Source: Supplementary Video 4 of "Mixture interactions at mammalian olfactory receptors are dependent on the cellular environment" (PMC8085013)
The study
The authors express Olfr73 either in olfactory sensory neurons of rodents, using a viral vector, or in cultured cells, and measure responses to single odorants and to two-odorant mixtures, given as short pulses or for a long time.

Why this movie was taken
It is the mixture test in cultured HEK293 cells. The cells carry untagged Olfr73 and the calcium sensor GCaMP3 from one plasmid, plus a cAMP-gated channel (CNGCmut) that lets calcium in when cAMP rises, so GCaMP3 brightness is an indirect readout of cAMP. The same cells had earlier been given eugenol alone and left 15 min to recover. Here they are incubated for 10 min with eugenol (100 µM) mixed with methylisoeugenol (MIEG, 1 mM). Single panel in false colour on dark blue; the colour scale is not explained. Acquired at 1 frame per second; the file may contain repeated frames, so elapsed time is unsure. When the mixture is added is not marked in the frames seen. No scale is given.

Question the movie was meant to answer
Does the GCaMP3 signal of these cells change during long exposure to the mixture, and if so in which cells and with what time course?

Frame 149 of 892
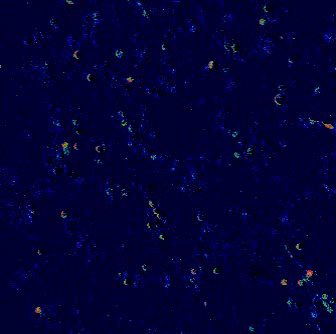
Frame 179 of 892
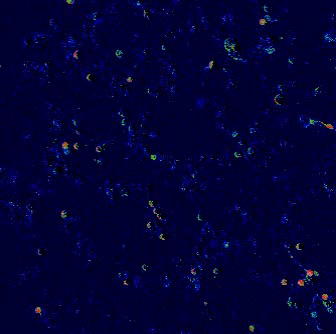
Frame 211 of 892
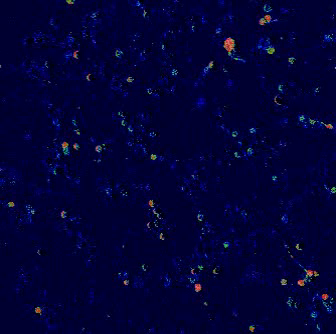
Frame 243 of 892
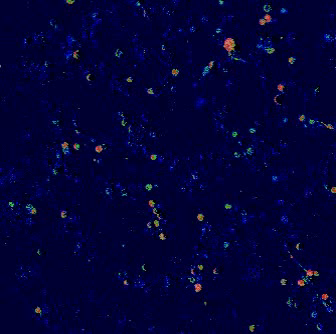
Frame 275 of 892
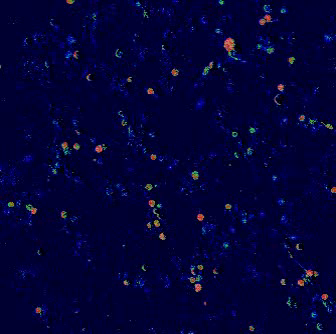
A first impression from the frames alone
A faint, smooth signal inside the 'empty' centre comes and goes with the population response. Seen: a soft patch without the grain of the labelled cells is barely present by frame 149-155, clear by frame 179, stays in place through the plateau, weakens by about 814 and is absent by about 840. The earlier notes do not mention it. Its time course resembles that of the responding culture. Inference: it may be a responding cell or detached clump out of focus, so the centre would not be cell-free. It could instead be an optical ghost of summed light from bright cells, which would act as an internal measure of total response. A smaller faint spot to its upper left around frames 211-243 may be of the same kind.

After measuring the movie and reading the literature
Faint patch is probably one out-of-focus responding cell
One dim, blurred spot in an apparently empty part of the culture brightens in both recordings, shifts with the cells between them and keeps its own timing, so it is most likely a responding cell or small clump out of focus rather than an optical ghost, although the focus itself could not be tested.

What could not be tested comes first: there is no focus series, raw data or bright-field image. That the patch is out of focus, is one cell, or responds through Olfr73 is inference.

The patch is real. At (200,102) in S4 it rises from near zero at frame 130 to full strength by about 240, holds, and fades between about 800 and 845, while equal discs in the empty area stay flat. The first reader had place and timing right. The claim that it follows the population holds only loosely: by frames 750-790 the field keeps 35% of its rise, the patch 94%.

This separates the two proposed explanations. Summed light must fade with the culture, and in 2 of 2 movies the patch does not. In S3, at frames 870-905, the field is at 15% and the patch at 101%. Counting only strongly coloured or near-saturated pixels gives 29-38%, so display saturation does not rescue the ghost.

The patch is also fixed to the sample. Between recordings the cells shift by about (-8.0,+2.8) px and the patch by (-8.7,+3.8); 8 of 51 other cells deviate as much or more.

A ghost of one cell needed a stricter test. In S4, cell (301,282) matches the patch within noise, and (309,272) nearly does, which counts against my reading. In S3 the first rises earlier and falls about 90 frames earlier than the patch, and the second also departs. Of 97 S4 cells, 0 match in both movies. Cells outside the field remain untested.

The patch's on and off times lie within the range of responding cells. It is dim and broad: 8.4 px wide against a median of 5.0. A responding cell or small clump out of focus is the best explanation; a large, weakly labelled cell in focus is the main rival. The smaller spot at (196,85) recurs in S3 and turns off earlier than the patch in both movies, so it is probably separate.

The paper's figure of this experiment, Fig. 6B, shows means of 26 cells; Fig. 5 and Figs S1-S6 do not show the patch. The microscopes were wide-field, where out-of-focus light is expected and described. The finding is ordinary. Its practical point is narrow: this central area is probably not fully cell-free, and this spot is neither a gauge of total response nor a safe background region.

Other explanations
1. In-focus but weakly labelled, large or flat cell: about 0.11. For: dim, steady, without grain; width alone does not prove defocus. Against: broader than nearly all peaks, no visible edge. Not separable without a focus series.
2. Ghost of one bright cell: about 0.01. For: two cells match in S4. Against: 0 of 97 match in both movies; no detected responder near the point-mirrored position (136,232); an inverted reflection would move opposite to the cells. Cells outside the field are not testable.
3. Ghost or glare of all bright cells: about 0.01. For: correlation 0.84 and 0.76. Against: late windows in 2 of 2 movies, at all display thresholds.
4. Fixed background, compression or display processing: about 0.01. Against: absent before the response and at the end, control discs flat, displaced in S3. The block edges seen near it come from compression and limit any reading of its shape.
5. Loose debris: about 0.01. Against: fixed within 0.4 px during S4 and in place relative to cells in both recordings.

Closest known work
Nearest opened: PMC5507494 (keyword passage) states that wide-field imaging also receives fluorescence from out-of-focus planes, so pixels can mix cells. Same: optical principle. Differs: dentate gyrus in vivo.
PMC5823956 (keyword passages): out-of-focus fluorescence contaminates regions of interest in brain imaging. Same principle.
PMC8085013 (source, keyword passages and figures): same cells as a mean; single-cell spread shown for another receptor and short pulse (Fig. S2B).
What is left as new: only that this particular movie contains such a spot. Searches on single-cell variability in HEK293 odorant assays returned no close match; hits not opened.

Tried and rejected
Control discs: flat. First S3 trace at the unshifted coordinate showed no rise; this was my registration error, corrected by the measured 8-px shift. Global ghost: rejected, also with saturated-pixel counts. One-cell ghost: the first test covered only 52 matched pairs including the patch; extended to all detected peaks it found two S4 matches, which fail in S3. My earlier wording that no cell shares its course was too broad for S4. Patch displacement against 51 others: acceptable, not exact. Caveat: intensities are decoded from a compressed false-colour display, with unknown scaling; times are file frames.

